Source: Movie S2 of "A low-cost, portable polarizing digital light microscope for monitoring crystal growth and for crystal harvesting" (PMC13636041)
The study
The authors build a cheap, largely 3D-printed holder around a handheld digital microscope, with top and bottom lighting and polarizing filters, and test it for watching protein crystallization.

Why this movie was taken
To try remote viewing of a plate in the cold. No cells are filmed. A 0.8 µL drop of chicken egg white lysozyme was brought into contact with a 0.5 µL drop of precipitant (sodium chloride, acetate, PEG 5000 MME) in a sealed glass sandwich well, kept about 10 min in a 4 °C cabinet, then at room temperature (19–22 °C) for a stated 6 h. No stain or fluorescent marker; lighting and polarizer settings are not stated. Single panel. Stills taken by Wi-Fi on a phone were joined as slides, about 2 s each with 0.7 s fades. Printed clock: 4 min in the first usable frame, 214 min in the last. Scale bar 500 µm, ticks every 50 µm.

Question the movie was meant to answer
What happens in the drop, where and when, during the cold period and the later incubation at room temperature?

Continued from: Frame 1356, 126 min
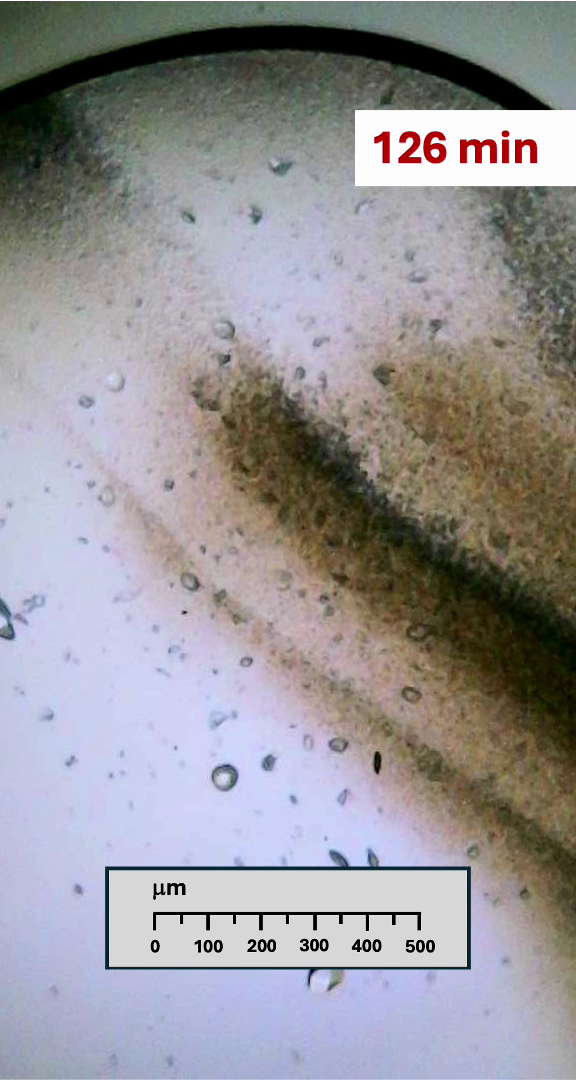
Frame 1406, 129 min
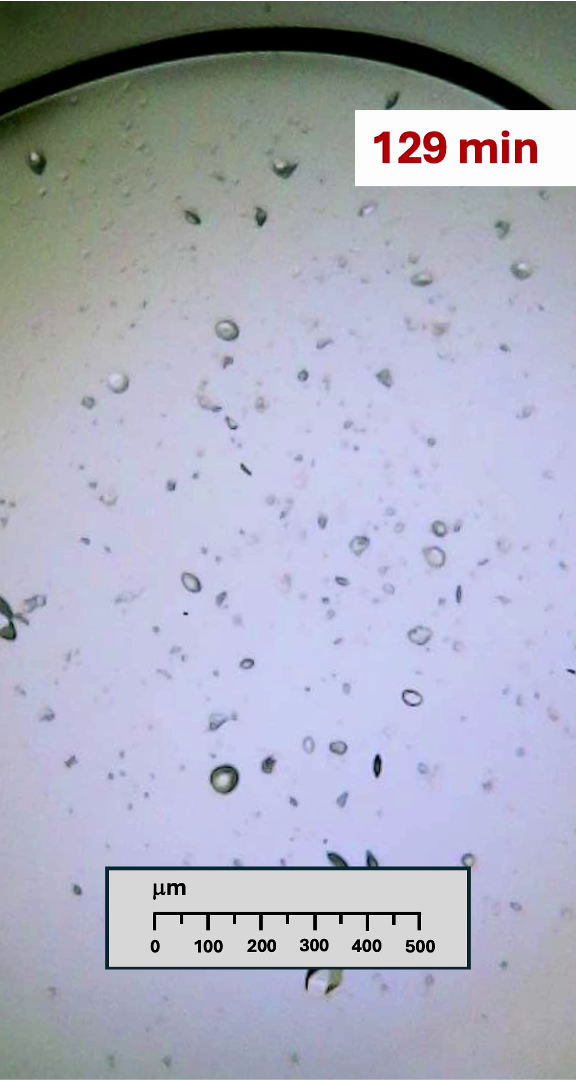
Lysozyme's dense phase is gone: within three minutes the core streak, the thinner streak and the grains between them have disappeared, leaving clear liquid. Such rapid, total clearing fits protein-rich droplets or weak aggregates, which in other lysozyme-salt systems form on cooling and redissolve on warming. Warming is therefore the likeliest cause, much later than the stated 10 min, though no temperature is shown. Condensation is unlikely, since the opacity ended exactly at the well boundary.

The young crystals remain. Some twenty smooth round, oval or spindle-shaped bodies, about 25-55 µm long, stand in the clear liquid where nothing like them stood at 4 min; a few have sharply pointed ends, and one beyond the slower margin shows straight facets. They survive conditions that removed the opaque material, so that material was more soluble and probably not the same ordered crystal. The ragged specks match those of 4 min and are probably debris.

In other work, cooling lysozyme into this two-liquid state, then warming to dissolve the dense liquid, is used to raise nucleation first and then favour crystal growth (PMC12155984). This drop may have followed that course.

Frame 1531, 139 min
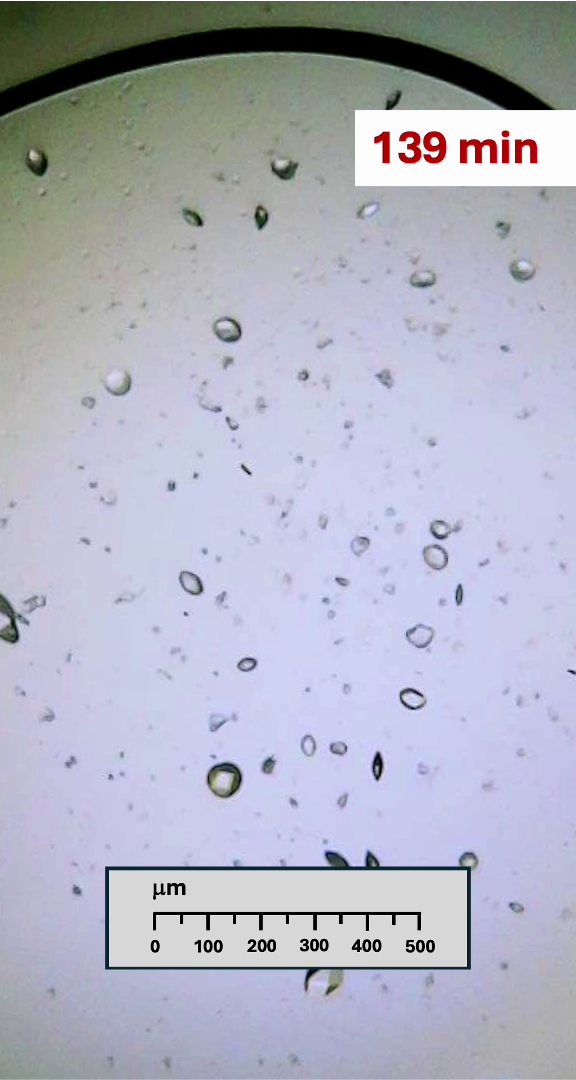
Lysozyme is now feeding crystals in the cleared liquid. Over ten minutes many separate bodies enlarge steadily in place: the round one goes from about 50-55 to 65 µm across and shows a squarish bright interior, while others gain roughly 5-10 µm, some becoming more angular. Ragged specks between them hardly change, so this isn't simply refocusing, and the emerging corners argue against bubbles or liquid droplets.

A growth of a quarter to half a micrometre per minute at each side is plausible for lysozyme, whose common tetragonal form can look square end-on and pointed from the side. The liquid stays clear and no new bodies appear; those that enlarge were already present at 126-129 min. Protein is therefore supersaturated for crystals but too dilute or too warm for the dense phase.

Redissolved protein probably feeds nuclei made earlier. Several of these crystals, near the curved boundary, can be followed back to specks that first appeared between 4 and 13 min, in clear liquid not yet reached by the opaque front, so those nuclei formed before both the turbidity around them and the clearing.

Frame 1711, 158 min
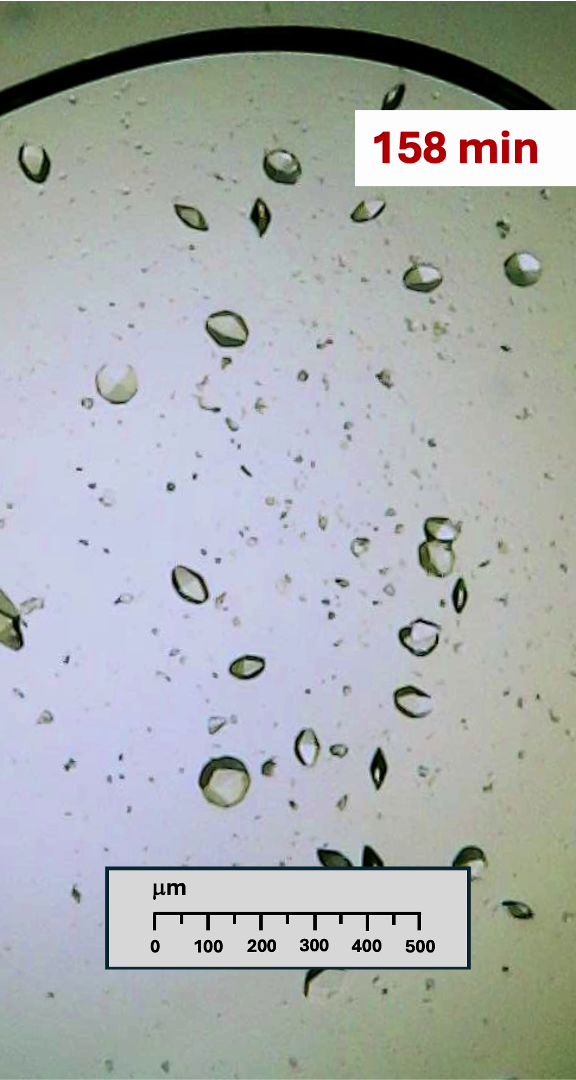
Lysozyme crystals are now unmistakable: the enlarging bodies have gained flat faces and straight ridges, with polygonal or pointed outlines depending on how each lies. These forms fit tetragonal lysozyme, the form reported for similar salt, acetate and PEG 5000 MME mixtures (PMC11783178), though shape alone does not prove the lattice. Bubbles or liquid droplets no longer explain these bodies.

Growth is fastest first. The large round crystal widens from about 65 to 80-85 µm by 142 min, reaches roughly 90 µm by 145 min, then gains only about 5-7 µm more by 158 min. Widely separated crystals slow together, so half a micrometre per minute was not a steady rate. A change shared across the drop points to temperature, or to a printed clock that does not match the true spacing of the stills; protein running low is possible but would more likely differ between crowded and open areas.

Two neighbours have grown into contact. Ragged specks stay similar in size and no new crystals appear, so protein is feeding established crystals rather than new nuclei.

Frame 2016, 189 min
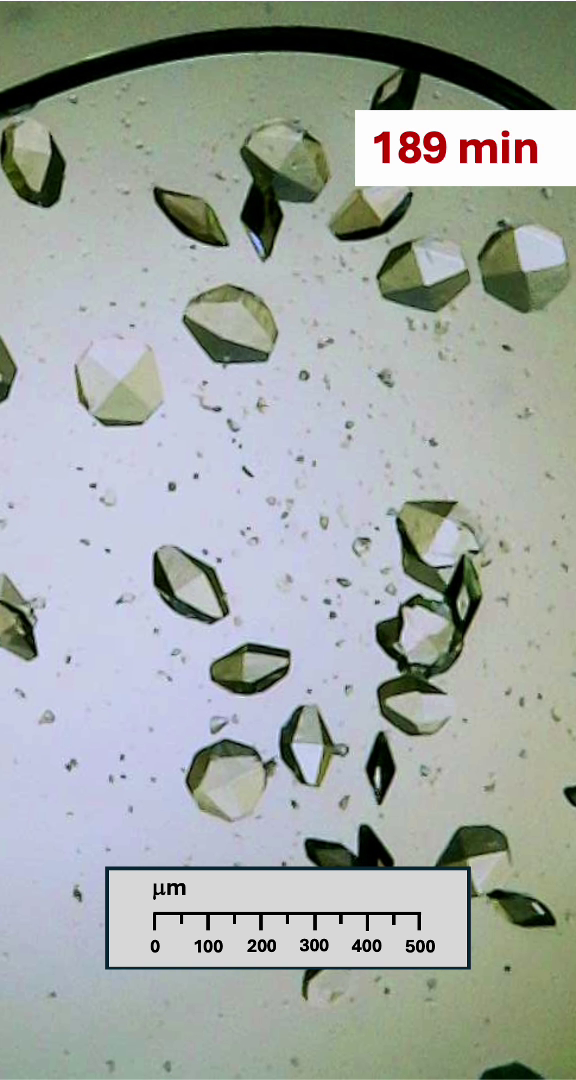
Lysozyme is now adding rapidly to existing crystals, so the liquid is still well supersaturated. The large crystal goes from about 95 to 150 µm across, and several others, such as the two rounded ones nearer the curved boundary, from 70-75 to roughly 165-170 µm, implying around ten times the volume or more if they keep their shape. The pace changes everywhere at once: widths rise by about 30-40 µm between 158 and 172 min, by only about 5 µm to 179 min, then quickly again, with growth even between stills both printed 189 min. Such shared jumps suggest an unreliable clock or a temperature shift more than local supply, so rates for single steps are uncertain.

Four pyramid faces now meet at a point in end-on crystals, while side views are pointed, strengthening the tetragonal case.

Neighbours meet and overlap, though some may lie at different depths. No new crystals appear among the unchanged specks; those at the edges probably grew into view. Added protein therefore goes to existing crystals rather than new nuclei.

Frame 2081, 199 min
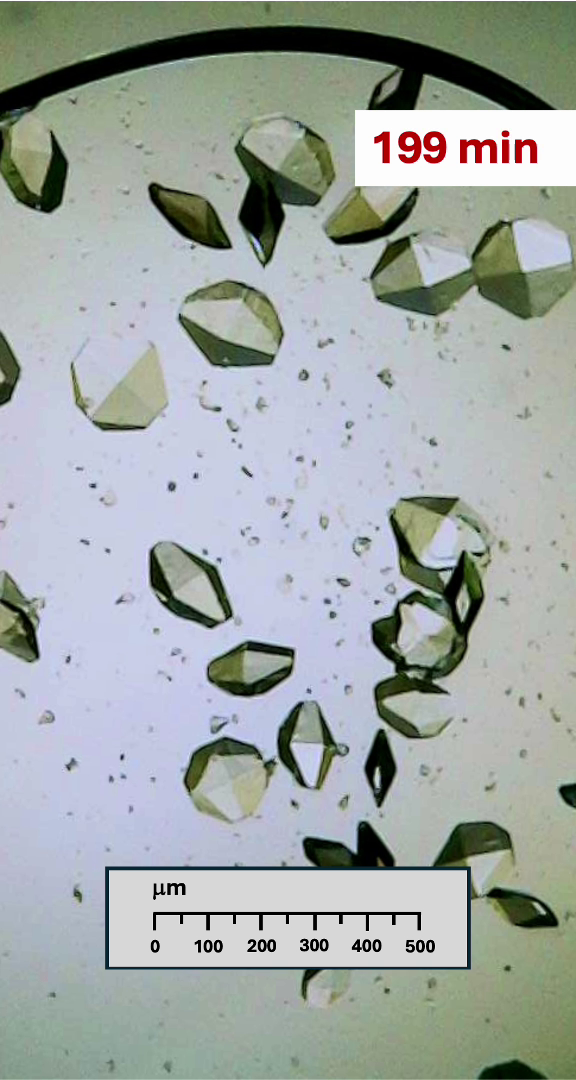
Lysozyme is still feeding the existing crystals, but unevenly across the drop. Near the curved boundary, the two rounded crystals go from about 170-175 to 190-200 µm across, roughly 40% more volume if they keep their shape, and touch as the gap between them closes. Farther in, the rounded crystal followed earlier goes only from about 150 to 160 µm. Two different stills were printed 189 min, so absolute rates are uncertain, but the comparison holds.

Orientation or temperature alone would hardly separate these two similarly viewed groups. Liquid near the boundary is therefore probably more supersaturated, through incomplete mixing in the thin well or extra protein left where the dense phase had spread. Crowding in the slower area could contribute, though the faster crystals are also close together.

Faces stay flat with sharp ridges, consistent with orderly layer growth. The specks are unchanged and no new crystals appear, so supersaturation still drives growth without visible new nucleation.

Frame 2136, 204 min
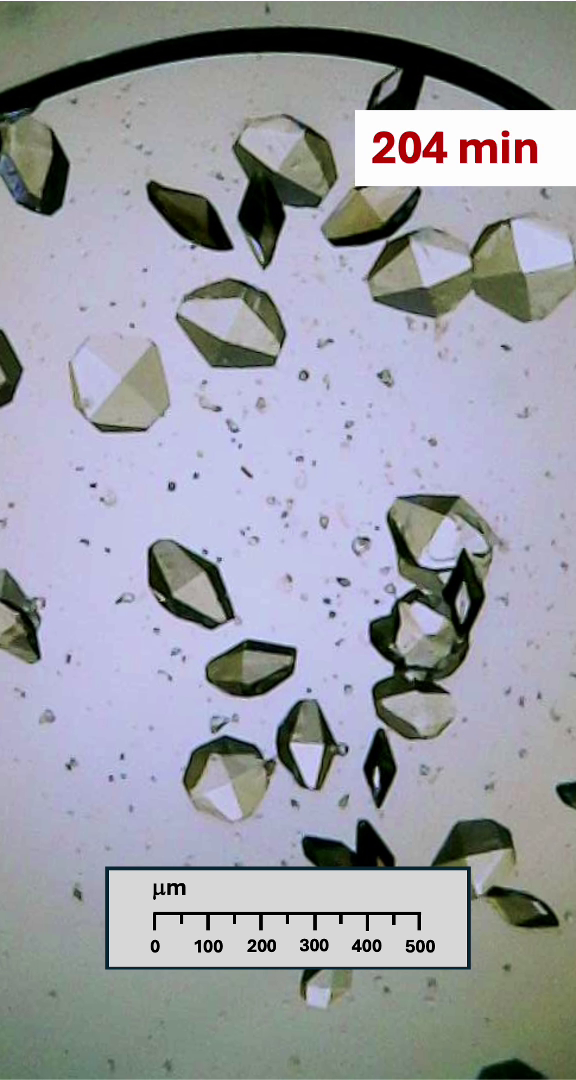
Lysozyme is still joining the existing crystals, at a pace no faster than before. Over five minutes the touching pair near the curved boundary and the end-on crystal beside them widen by roughly 5-10 µm, to about 190-205 µm, while the rounded crystal farther in gains perhaps 5 µm from about 160 µm. These gains are near the measurement limit, so they agree with the uneven growth noted earlier but add little support for it.

The liquid therefore remains supersaturated, though the growth is too small to show whether protein is running low. Outlines expand on several sides while faces stay flat, as expected if molecules keep joining at layer edges. The pair stay in contact without visibly merging; each probably keeps its own lattice orientation.

Brighter facets on the end-on crystal reflect changed lighting, not new faces. Specks hold their size and no new crystals appear, so nucleation still seems to have stopped.

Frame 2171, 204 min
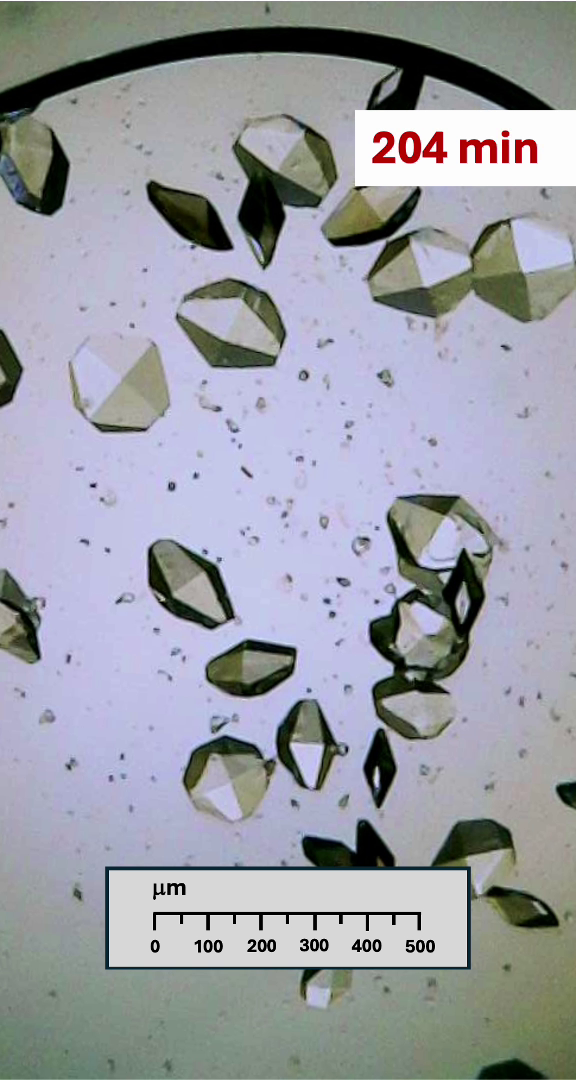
The lysozyme crystals show no change here, because the clock stays at 204 min and the same still is being held. Every crystal keeps its outline and facets, the touching pair near the curved boundary keeps its contact line, and the specks stay where they were. Since no experimental time passes, this can't be read as growth stopping or as protein reaching its solubility limit.

Whether the liquid is still supersaturated remains open. If it is, the crystals in the 214 min still should be slightly wider, with faces still flat. If protein has run down to equilibrium with the crystals, they should hold their size, and rounding corners would instead suggest that warming had begun to dissolve them.

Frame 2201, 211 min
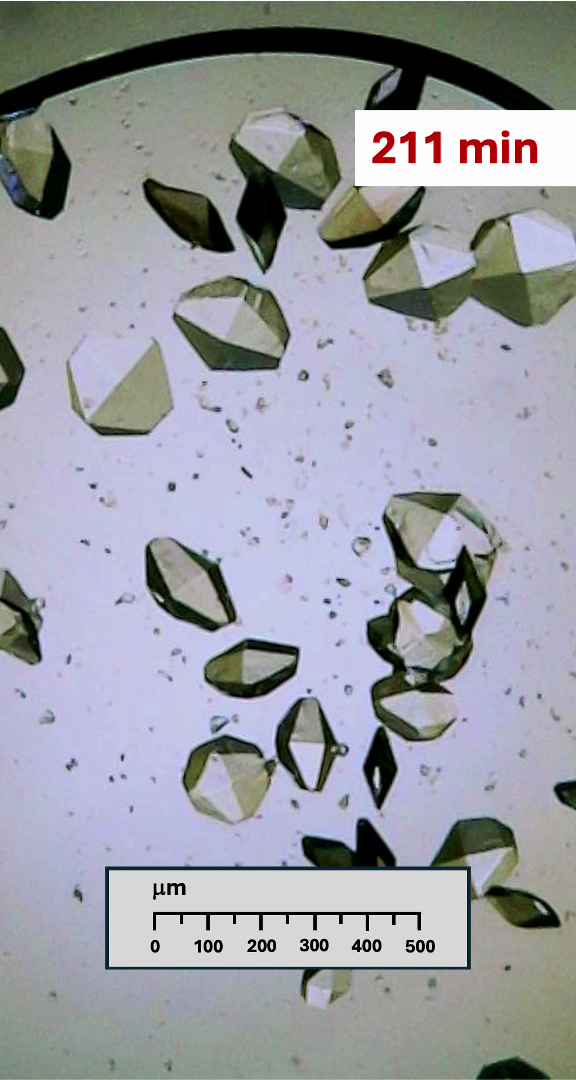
Lysozyme is still leaving the solution for the crystals, so the liquid had not reached equilibrium with them at 204 min. In seven minutes, the end-on crystal near the curved boundary and the left member of the touching pair each widen by roughly 10 µm, to about 200 and 210 µm. The rounded crystal farther in gains only about 5 µm, reaching nearly 170 µm. Several outlines expand on opposite sides, so this is not simple drift, and the repeated contrast strengthens the case for a richer protein supply near the boundary, although the smaller gain is near the measurement limit.

Corners stay sharp, with no rounding that would suggest dissolution. The end-on crystal's four facets now look like two because neighbouring facets match in brightness; changed lighting is likelier than faces fusing. Specks keep their size and no new crystals appear, so the remaining supersaturation sustains growth without visible nucleation.

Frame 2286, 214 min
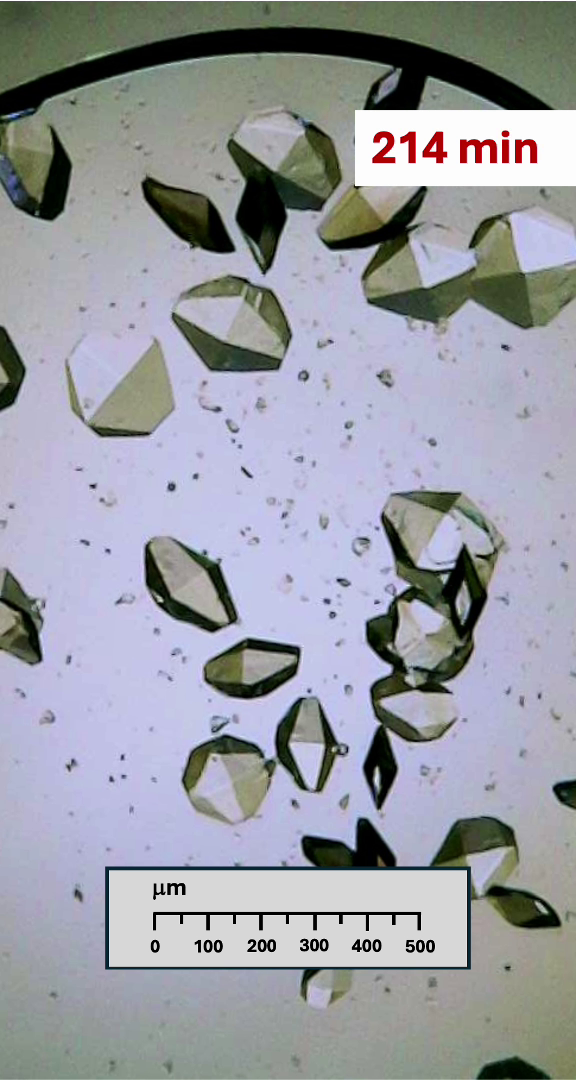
Lysozyme is probably still joining the crystals when the movie ends. In three minutes the end-on crystal near the curved boundary and its elongated neighbour each widen by roughly 5 µm, with edges moving outward on opposite sides, while specks beside them stay put. The rounded crystal farther in gains at most a couple of micrometres. These changes are near the measurement limit, but their direction fits the richer supply near the boundary suggested earlier. Sharp corners and flat faces give no sign of dissolution, and no new crystals appear, so the solution probably remains supersaturated without visible nucleation.

Overall, a limited set of crystals grew through two phases. At least six were visible by 13 min, grew slowly while the drop was opaque, and grew several times faster after it cleared by 129 min. They therefore nucleated during or just after the stated cold period, though one drop cannot show that cold caused it. The opaque material's identity is also unresolved; its loss while crystals survived shows it was more soluble than they are. The last still falls well short of the stated six hours, so final crystal size and equilibrium remain unknown.

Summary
Salt screens repulsion between lysozyme molecules and PEG crowds them together, so the protein becomes supersaturated as the two drops mix. At 4 min the liquid is clear apart from ragged specks. By 13 min an opaque, probably protein-rich zone crosses the drop, and at least six new specks about 10 µm across have appeared in clear liquid ahead of it. The zone spreads in steps at about 19-24, 38, 45 and 55 min, reaching the curved boundary and leaving paler seams. The specks reach about 20 µm by 35 min before it hides them, and a straight-edged body beside the opposite margin grows from about 30 to 60 µm between 55 and 121 min.

Between 123 and 129 min the opacity vanishes, probably because droplets or weak aggregates redissolve on warming, and uncovers some twenty smooth or spindle-shaped young crystals. They show flat faces by 158 min, take tetragonal-looking bipyramidal forms and grow strongly by 172-189 min, the largest reaching about 200-215 µm. No new crystals appear after the clearing. Most ragged specks never change and are probably inert. Crystals are still enlarging slightly at 214 min.

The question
The movie dates the crystals better than it dates the temperature. Several crystals near the boundary trace back to specks absent at 4 min and present at 13 min, so they nucleated during or just after the stated cold period. Roughly two dozen crystals stand in view at the end, mainly in and beside the formerly opaque zone.

The companion room-temperature movie acts as a rough control. Its drop stays clear from 19 to 320 min, yet crystals of about 15-25 µm are present at 19 min and faceted by 57 min. Cold is therefore not needed for nucleation, but it probably causes the opacity. Opacity lasting to 123 min and clearing within six minutes suggests the plate stayed cold, or was cooled again, far longer than 10 min. No temperature is shown, each condition is a single drop, and 214 min falls short of six hours.

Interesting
1. The crystals near the boundary appeared in clear liquid before the opaque front reached them, so the dense phase did not nucleate those. Others first seen inside it at 126 min may have begun either way. Confidence is high for the order, low for what set their number. Test: hold replicate drops just above and just below clouding and count crystals.

2. Crystals grew at roughly 0.2 µm per minute in width while the drop was opaque, about 1 µm per minute in the room-temperature drop between 19 and 89 min, and about 2 µm per minute after clearing. Cold kinetics, or protein held in the dense phase and then released, could explain this; in other work lysozyme is cooled to raise nucleation, then warmed to dissolve the dense liquid and favour growth (PMC12155984). Crystals slow and speed up together between stills, so the printed times may be unreliable. Test: log well temperature and true image times.

3. The opaque front advanced in steps and left seams, then vanished while crystals survived, so the opaque material was more soluble than the crystals. Depletion between precipitation bursts, flow or temperature cycling could make the steps. Confidence is moderate for the steps, low for the mechanism. Test: track tracer beads, label some lysozyme fluorescently, and repeat with premixed and protein-free drops.

